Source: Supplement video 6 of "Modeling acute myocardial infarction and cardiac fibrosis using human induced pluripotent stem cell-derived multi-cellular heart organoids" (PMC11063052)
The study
The authors grow two kinds of three-dimensional organoid from human induced pluripotent stem cells, cardiac organoids (COs, mostly cardiomyocytes) and heart organoids (HOs, with cardiomyocytes, fibroblasts and endothelial cells). They compare them untreated, under chemical ischemia (cobalt chloride in glucose-depleted medium) and after ischemia-reperfusion (then medium rich in glucose and calcium for 72 h).

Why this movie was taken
It appears to belong to the calcium transient recordings used to analyse beating. The caption gives only the video number, so organoid type and treatment are not certain; from the file order it is probably untreated HOs, but another CO or HO condition is possible. Green is most likely a calcium-sensitive fluorescence signal, brighter when calcium rises; the dye is not named in the available text. Single panel, several organoids in one field, no labels. The paper analyses calcium fluorescence over 20 s; frame interval and scale are not stated.

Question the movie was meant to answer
Does the fluorescence of the organoids change over time, and if so, with what rhythm, size and spatial pattern?

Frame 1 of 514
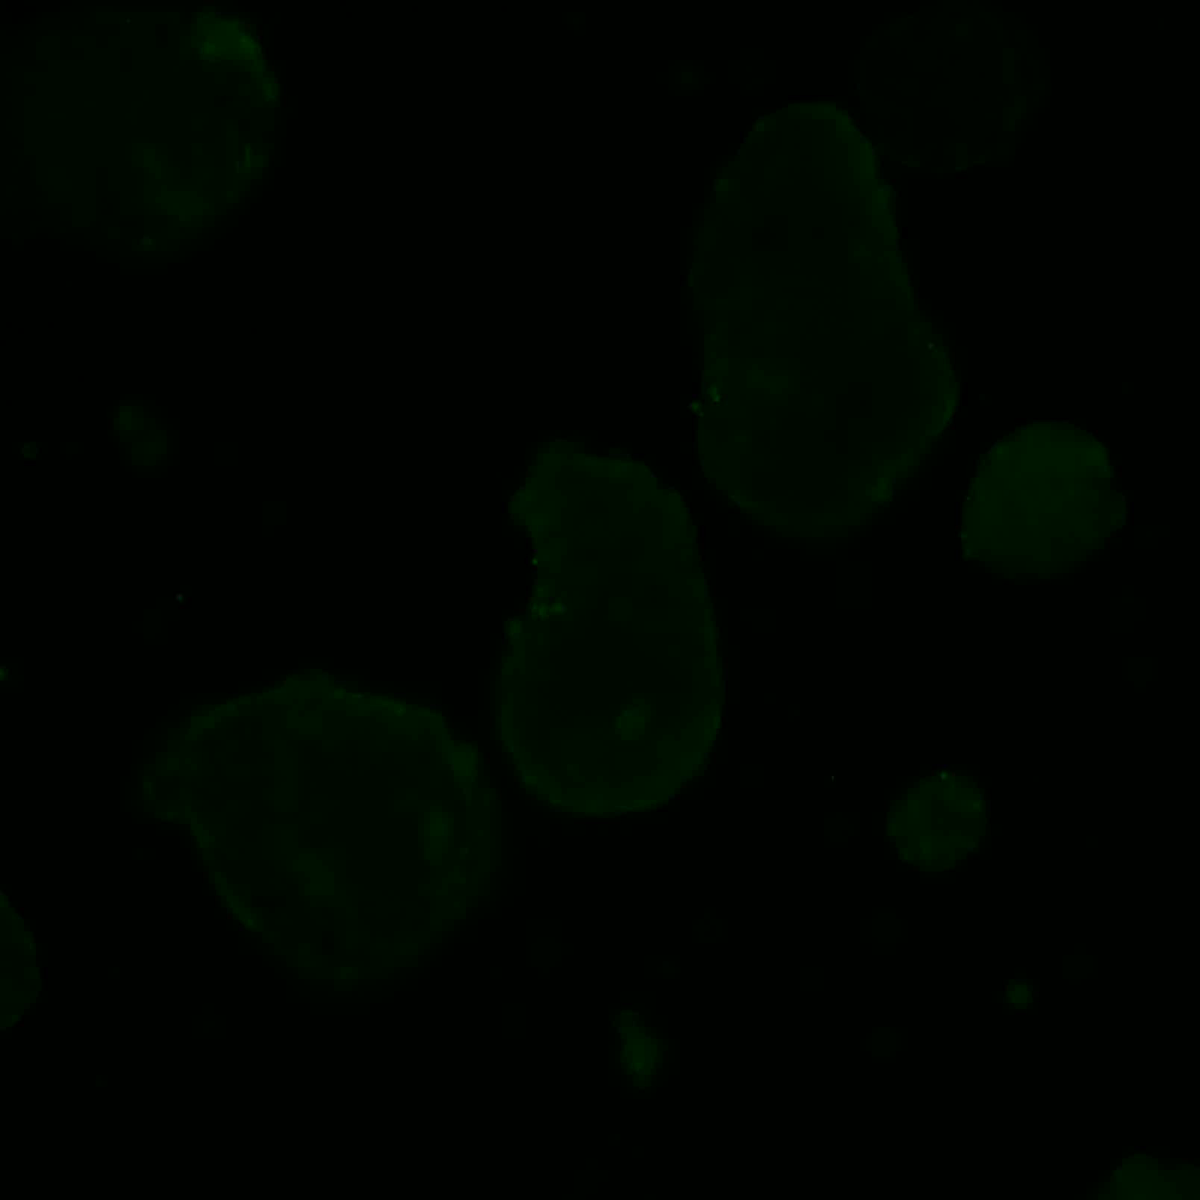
These organoids are small pieces of heart-like tissue grown from human pluripotent stem cells: mostly cardiomyocytes, with fibroblasts and endothelial cells too if these are heart organoids. In cardiomyocytes generally, an action potential opens L-type calcium channels, the entering calcium triggers further release from the sarcoplasmic reticulum through ryanodine receptors, and the rise drives contraction. SERCA and the sodium-calcium exchanger then clear it, and gap junctions pass excitation from cell to cell so that the tissue fires as one. The presumed calcium signal therefore tests whether each organoid paces itself, how regularly, and whether its cells fire together. Organoids that do not touch have no electrical link, so they could keep separate rhythms.

At this moment the signal is dim in every organoid, which fits resting, diastolic calcium between beats, although one frame cannot separate that from weak dye loading or quiescent tissue. The large organoids are outlined by a slightly brighter rim around a dark interior, probably because dye and light reach the outer cell layers best; a less viable core is another possibility. Two small rounded organoids glow more evenly, as thinner tissue would. The few bright specks at the edges may be dying cells with high calcium or trapped dye, rather than pacemaker sites.

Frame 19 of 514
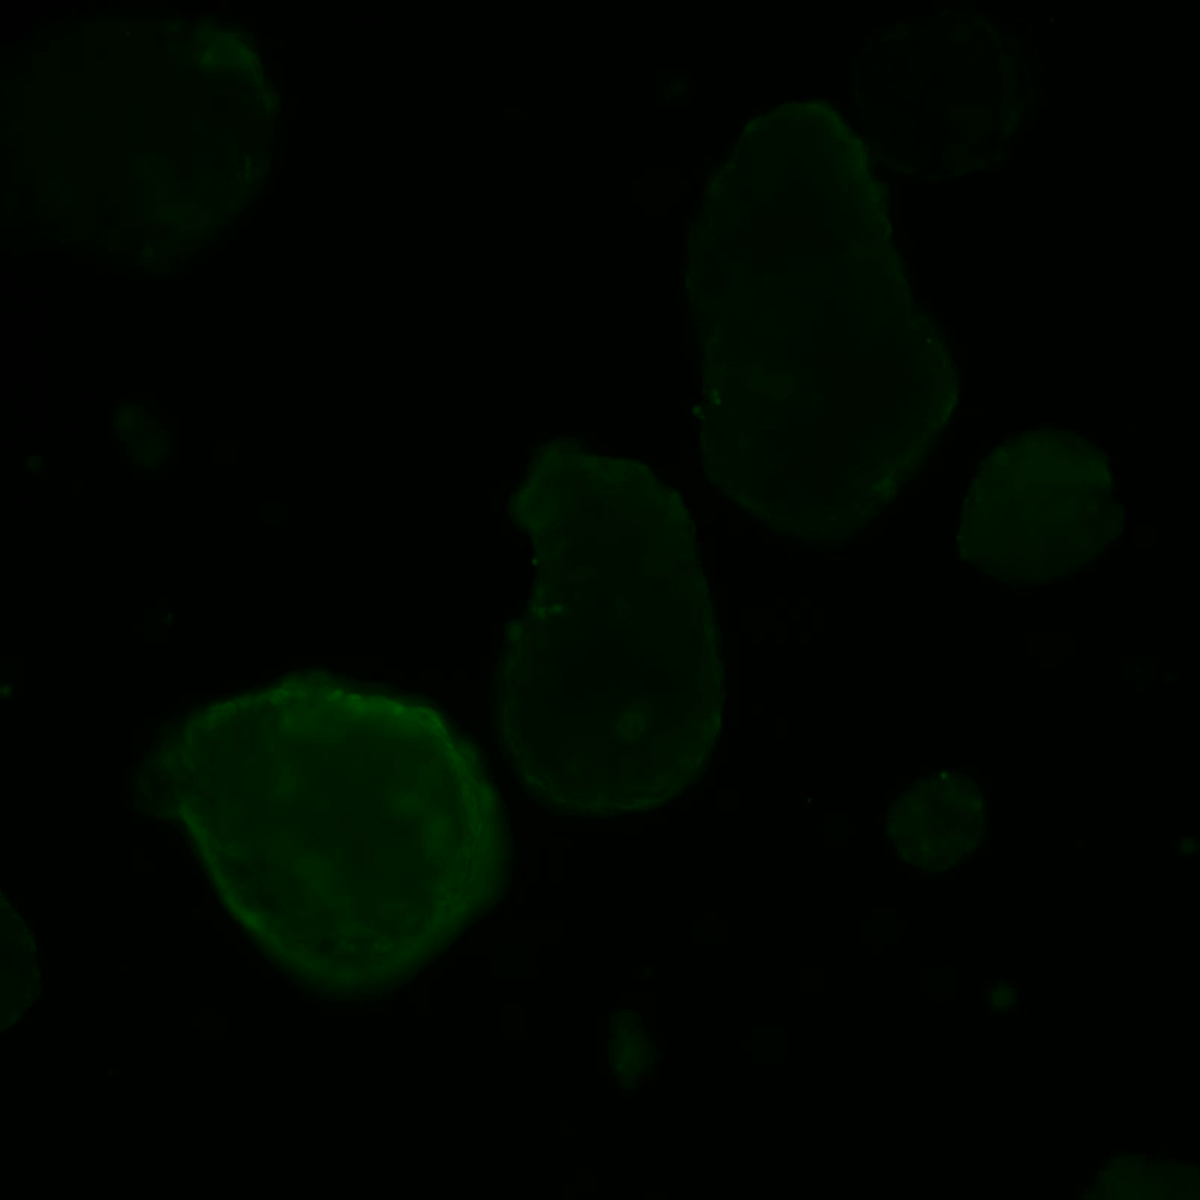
The organoids are firing calcium transients one after another, so the dim state at the start was diastole rather than quiescence or failed loading. The upper elongated organoid and the one cut by the left edge fire together: both begin to rise at frame 2, peak at 3–5 and have lost much of their signal by 8–11. The small round piece on the right follows at frame 6 and the middle organoid at 8; the middle one has largely fallen by 19, when the lower-left organoid fires, having been dim at 16.

Each rise takes three to five frames or fewer and involves the whole visible tissue, as expected if gap junctions spread an action potential quickly and ryanodine receptors release stored calcium. The upper organoid is caught halfway up at frame 2, and its regions have risen by similar fractions, so no part clearly leads. The decline is slower, probably reflecting SERCA and sodium-calcium exchanger clearance.

The staggered timing across gaps suggests separate pacemakers; a chance sequence is likelier than a travelling wave, but repeated beats must show this. The upper-left organoid and the larger small round one show no clear transient yet.

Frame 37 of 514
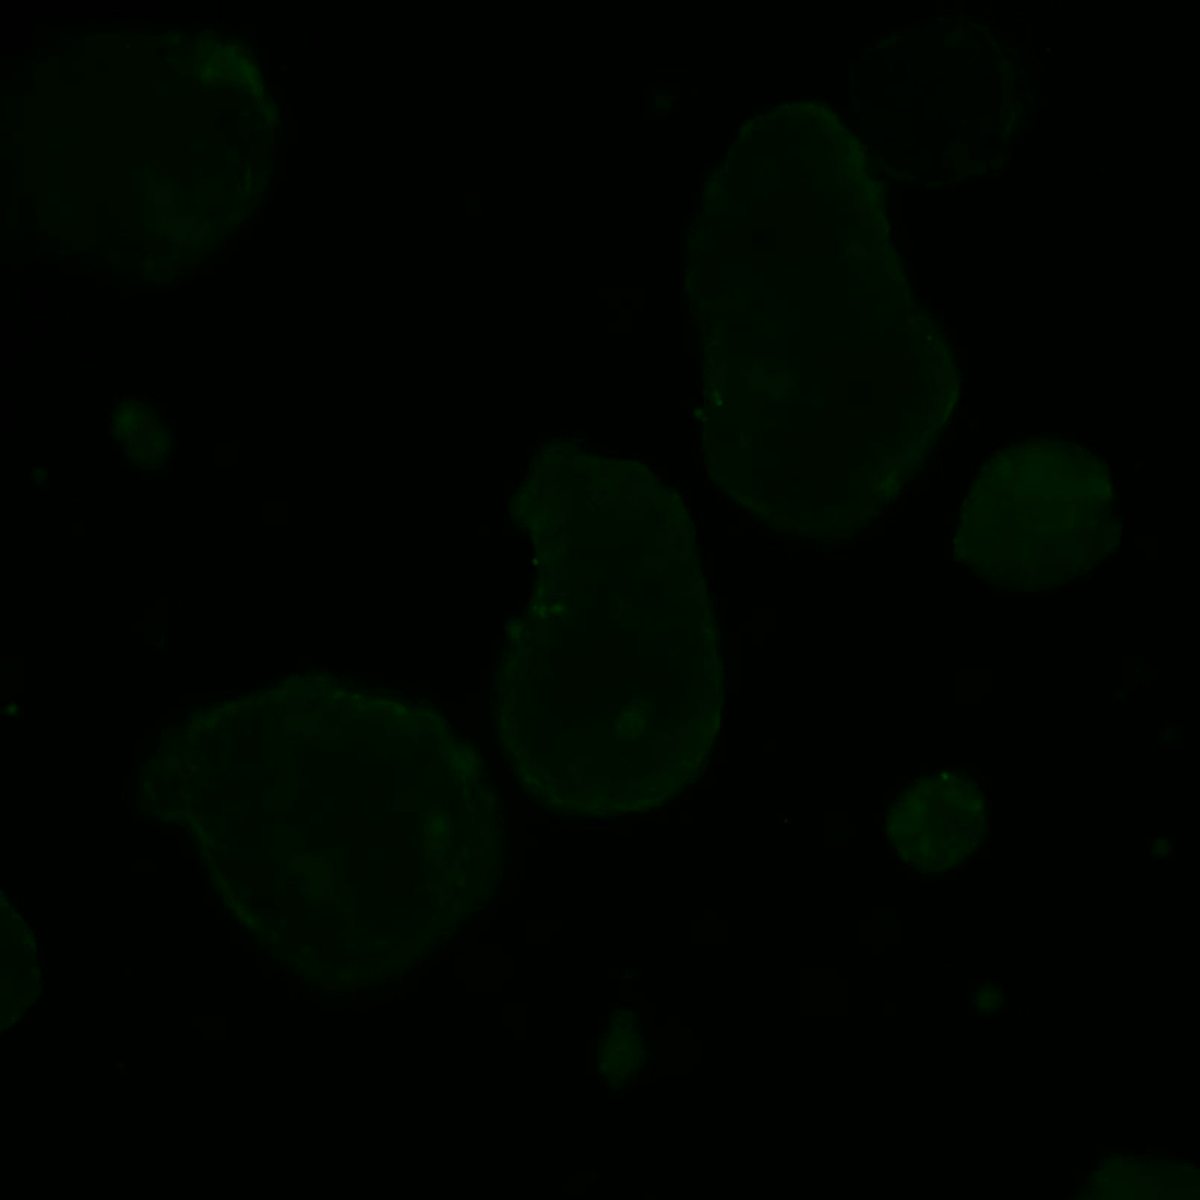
The lower-left organoid clears its calcium and returns to diastole: its signal stays high to about frame 26, is clearly falling by 28 and is near baseline by frames 34–37. This decline, complete some 15–18 frames after a rise of three frames or fewer, supports a fast release followed by slower removal, probably by SERCA and the sodium-calcium exchanger, although dye unbinding may lengthen it. The whole tissue dims together, as expected of coupled cells repolarising almost in unison.

Meanwhile two much smaller pieces fire. The tiny one near the left side lights up at frame 29 for the first time, and the small round one on the right at 32, its second beat, about 26 frames after the first; both remain partly raised at frame 37. Even small aggregates therefore contain excitable cells, probably cardiomyocytes with their own pacemaker activity.

The upper and middle organoids show no second beat yet, so their diastole outlasts the transient. The upper-left and larger small round organoids still show no clear transient.

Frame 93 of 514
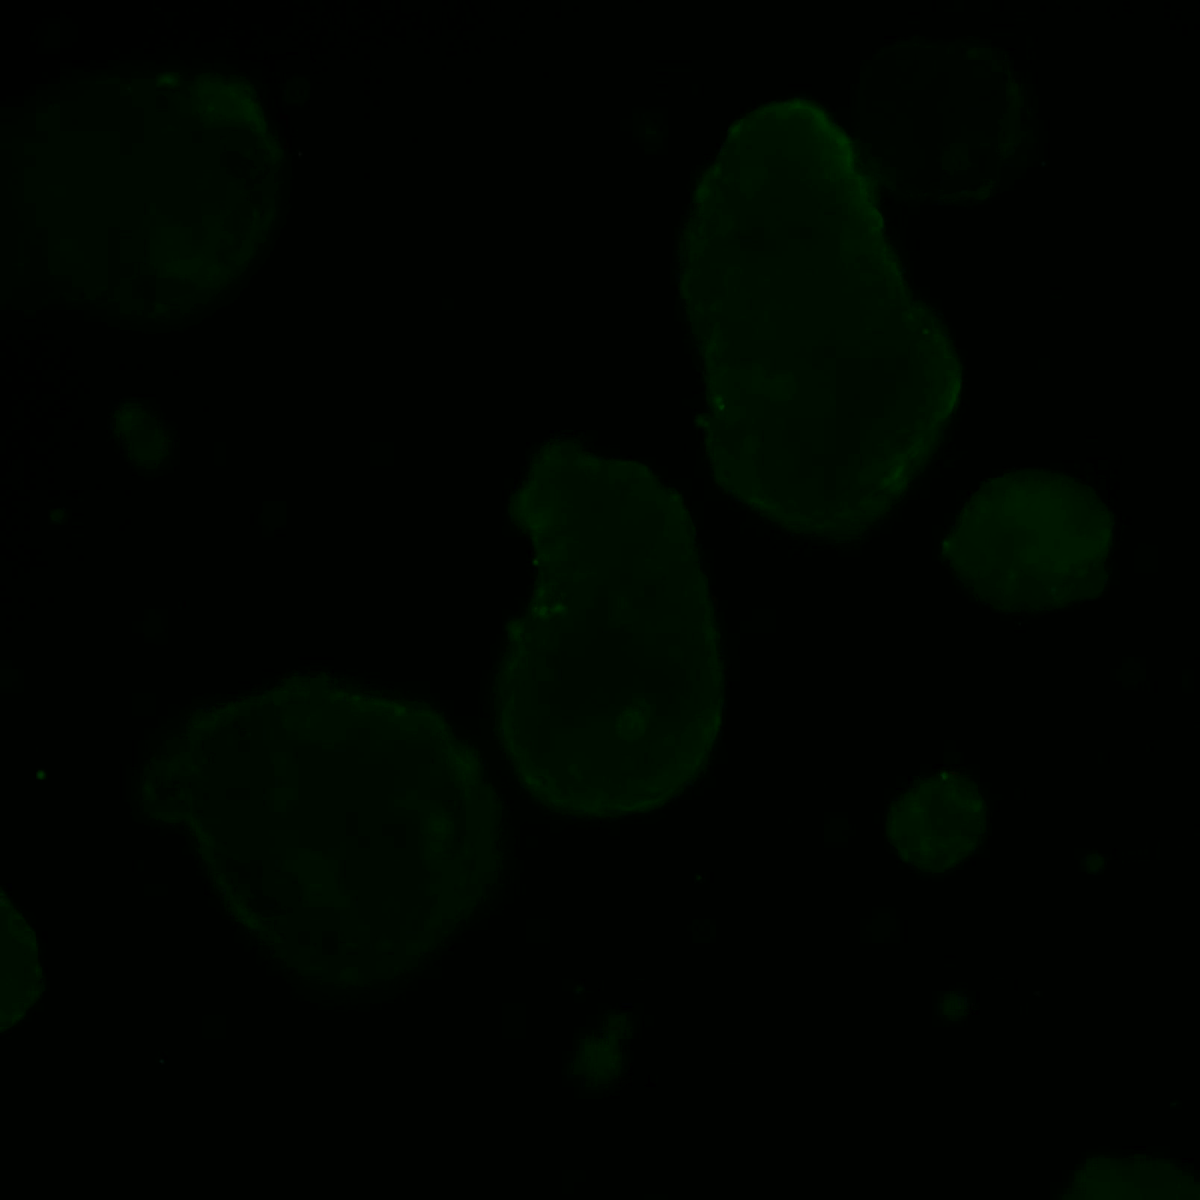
The lower-left organoid fires again, so it paces itself repeatedly. It rests at frame 55, rises at 58 and is nearly back to baseline by 74. Its two upstrokes lie about 39 frames apart with no beat between, and the second decline is about as long as the first, suggesting similar release and clearance on each beat.

The other tissues take two turns here. The middle organoid fires at frames 40 and 72, the upper and left-edge organoids together at 40–43 and again at 82, the small round right piece at 58 and 85, and the tiny left piece at 72. The middle organoid therefore cycles about every 32 frames and the upper about every 41, while the small right piece, at about 26, is fastest. The middle organoid and tiny piece, some 20 frames apart before, now coincide. Such shifting phases argue against one travelling wave and favour separate pacemakers, probably set by differing spontaneous depolarisation rates. The upper and left-edge organoids have coincided three times despite lying far apart, so their periods must be very similar.

By frame 93 the upper organoid is only slightly raised. The upper-left and larger small round organoids still show no clear transient: they may be quiescent, poorly coupled or lacking excitable cells.

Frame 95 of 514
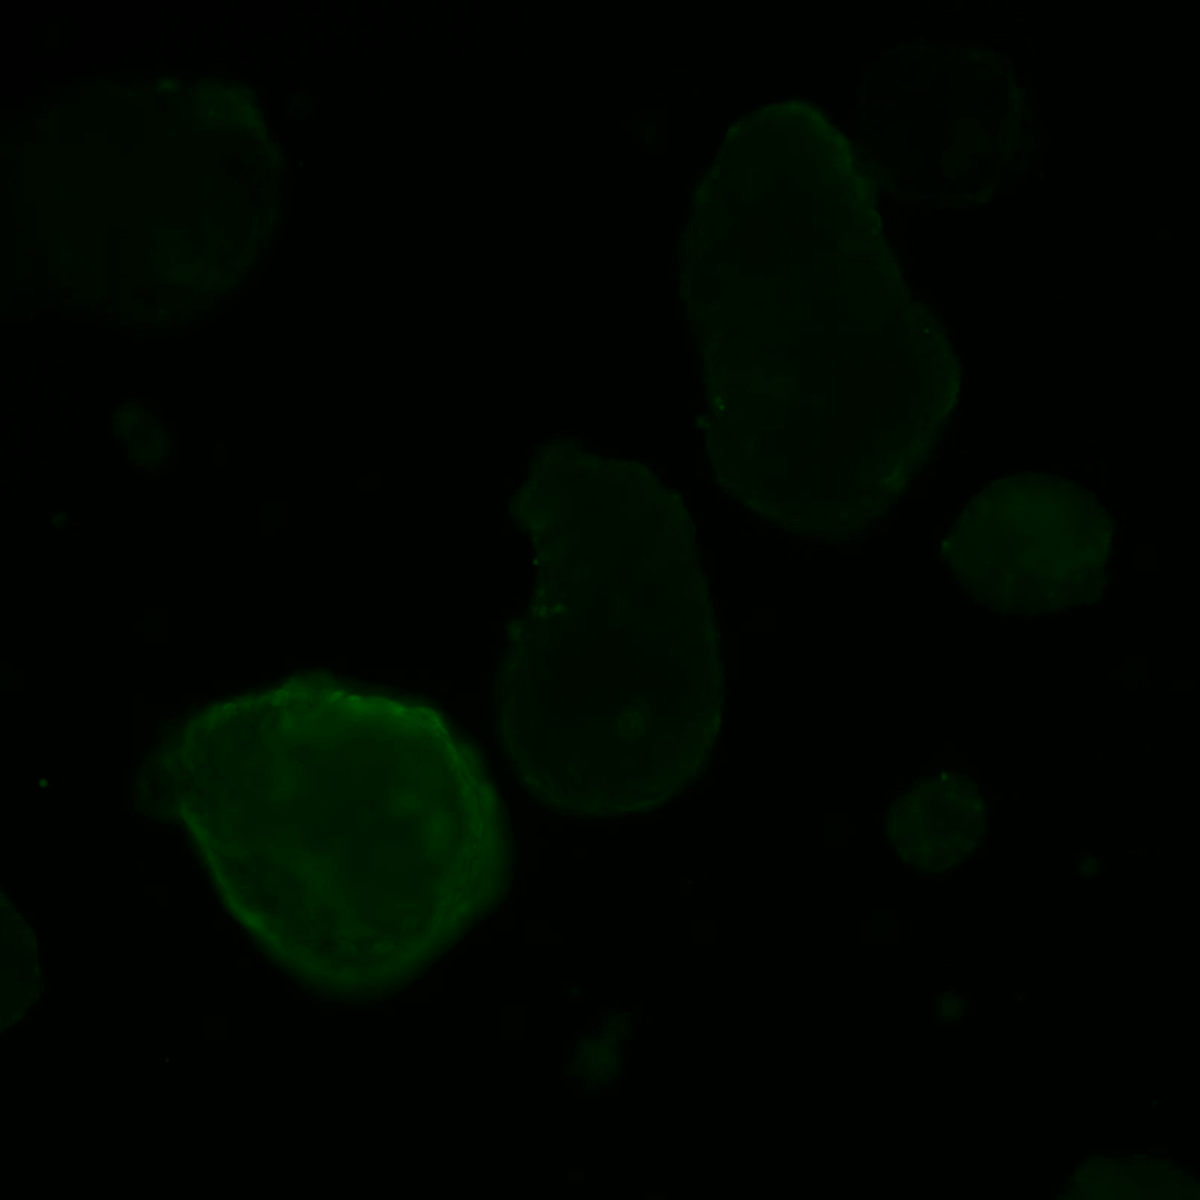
The lower-left organoid fires its third calcium transient, moving from diastole at frame 93 to bright nearly throughout at frame 95, as expected when L-type calcium entry triggers store release almost together in coupled cells. The picture renews only every few frames, so this does not show that the rise is faster than before. Upstrokes at frames 19, 58 and 95 average about 38 frames apart, so its pacemaker looks fairly regular. If the 514 frames span the 20 s analysed, that is roughly 40 beats per minute.

The small lobe on its left side brightens only by about half while the main body roughly triples, which qualifies the earlier claim that the whole visible tissue responds. The lobe may be poorly coupled or partly non-myocyte tissue, or just poorly loaded. The lobe and the rim beside it also jerk outward as calcium rises, by about 3% of the organoid's width, so the main body is probably contracting and pushing them aside.

The upper, middle and small right organoids do not fire with it and are equal or slightly dimmer, again fitting independent pacemakers.

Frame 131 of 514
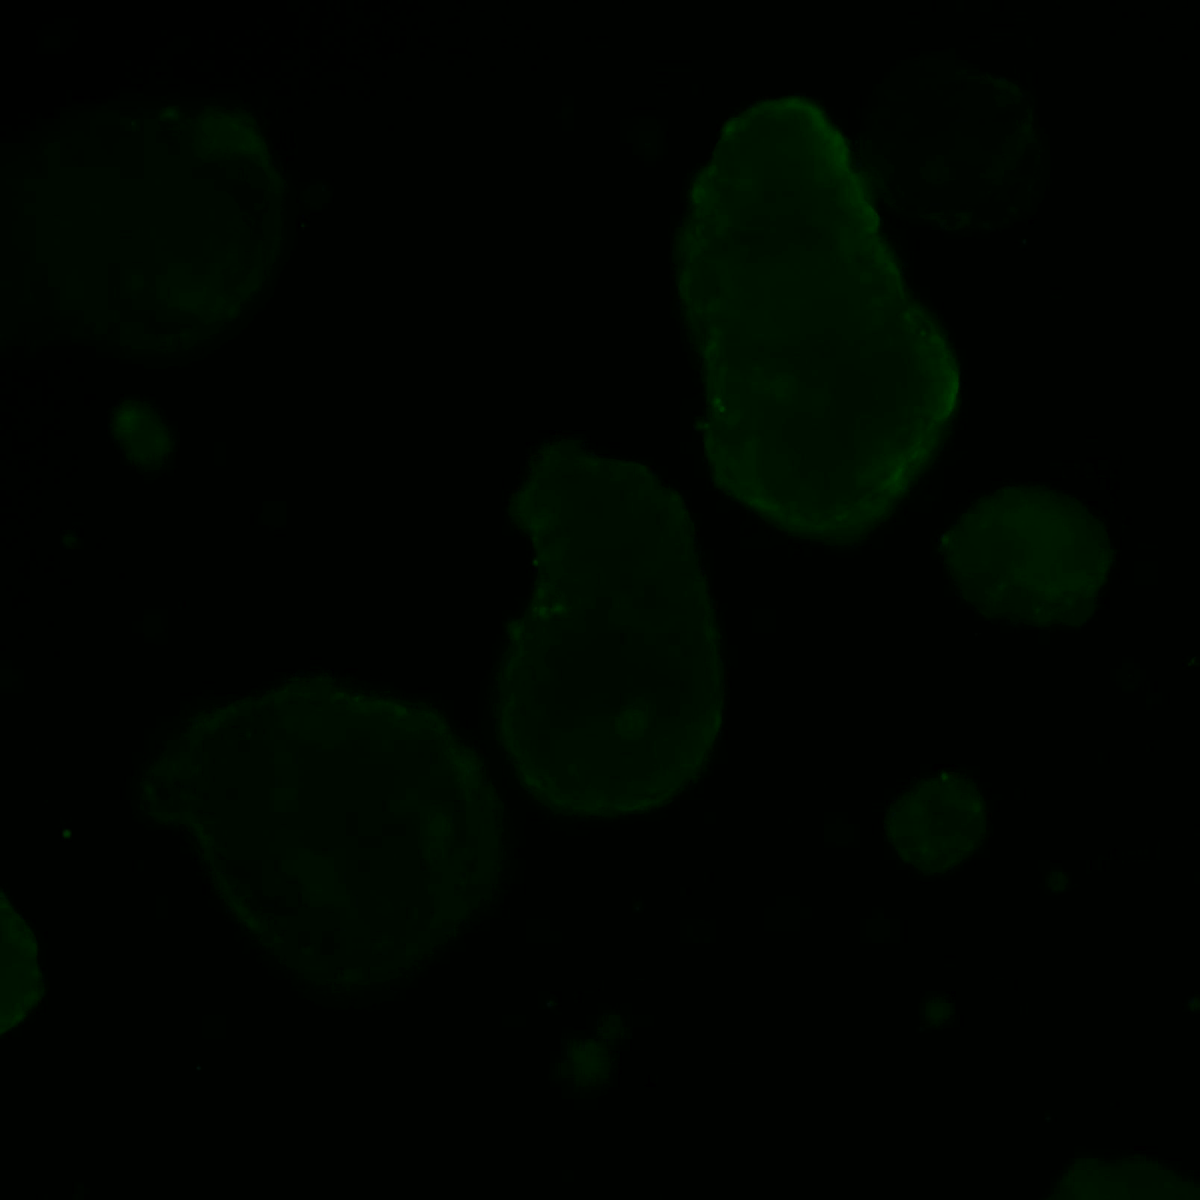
The lower-left organoid completes its third transient while other pacemakers take their turns. Its calcium stays high through frame 101, falls by 107 and is near resting level by 119, repeating the earlier slow clearance. Its side lobe, which brightened only weakly, now rests at similar brightness to the main body, so poor dye loading looks less likely as the reason.

The middle organoid fires between frames 101 and 107, and the small round right piece between 107 and 113. The upper organoid, left-edge organoid and tiny left piece all rise between 119 and 125, the upper and left-edge ones in step for the fourth time.

The lower-left, middle and upper organoids keep the order of their previous round, but reverse that of the opening one. A fixed travelling wave would not do this; pacemakers with similar but unequal periods would. The middle organoid still cycles about every 32 frames and the upper about every 41.

The upper-left and larger small round organoids still show no clear transient.

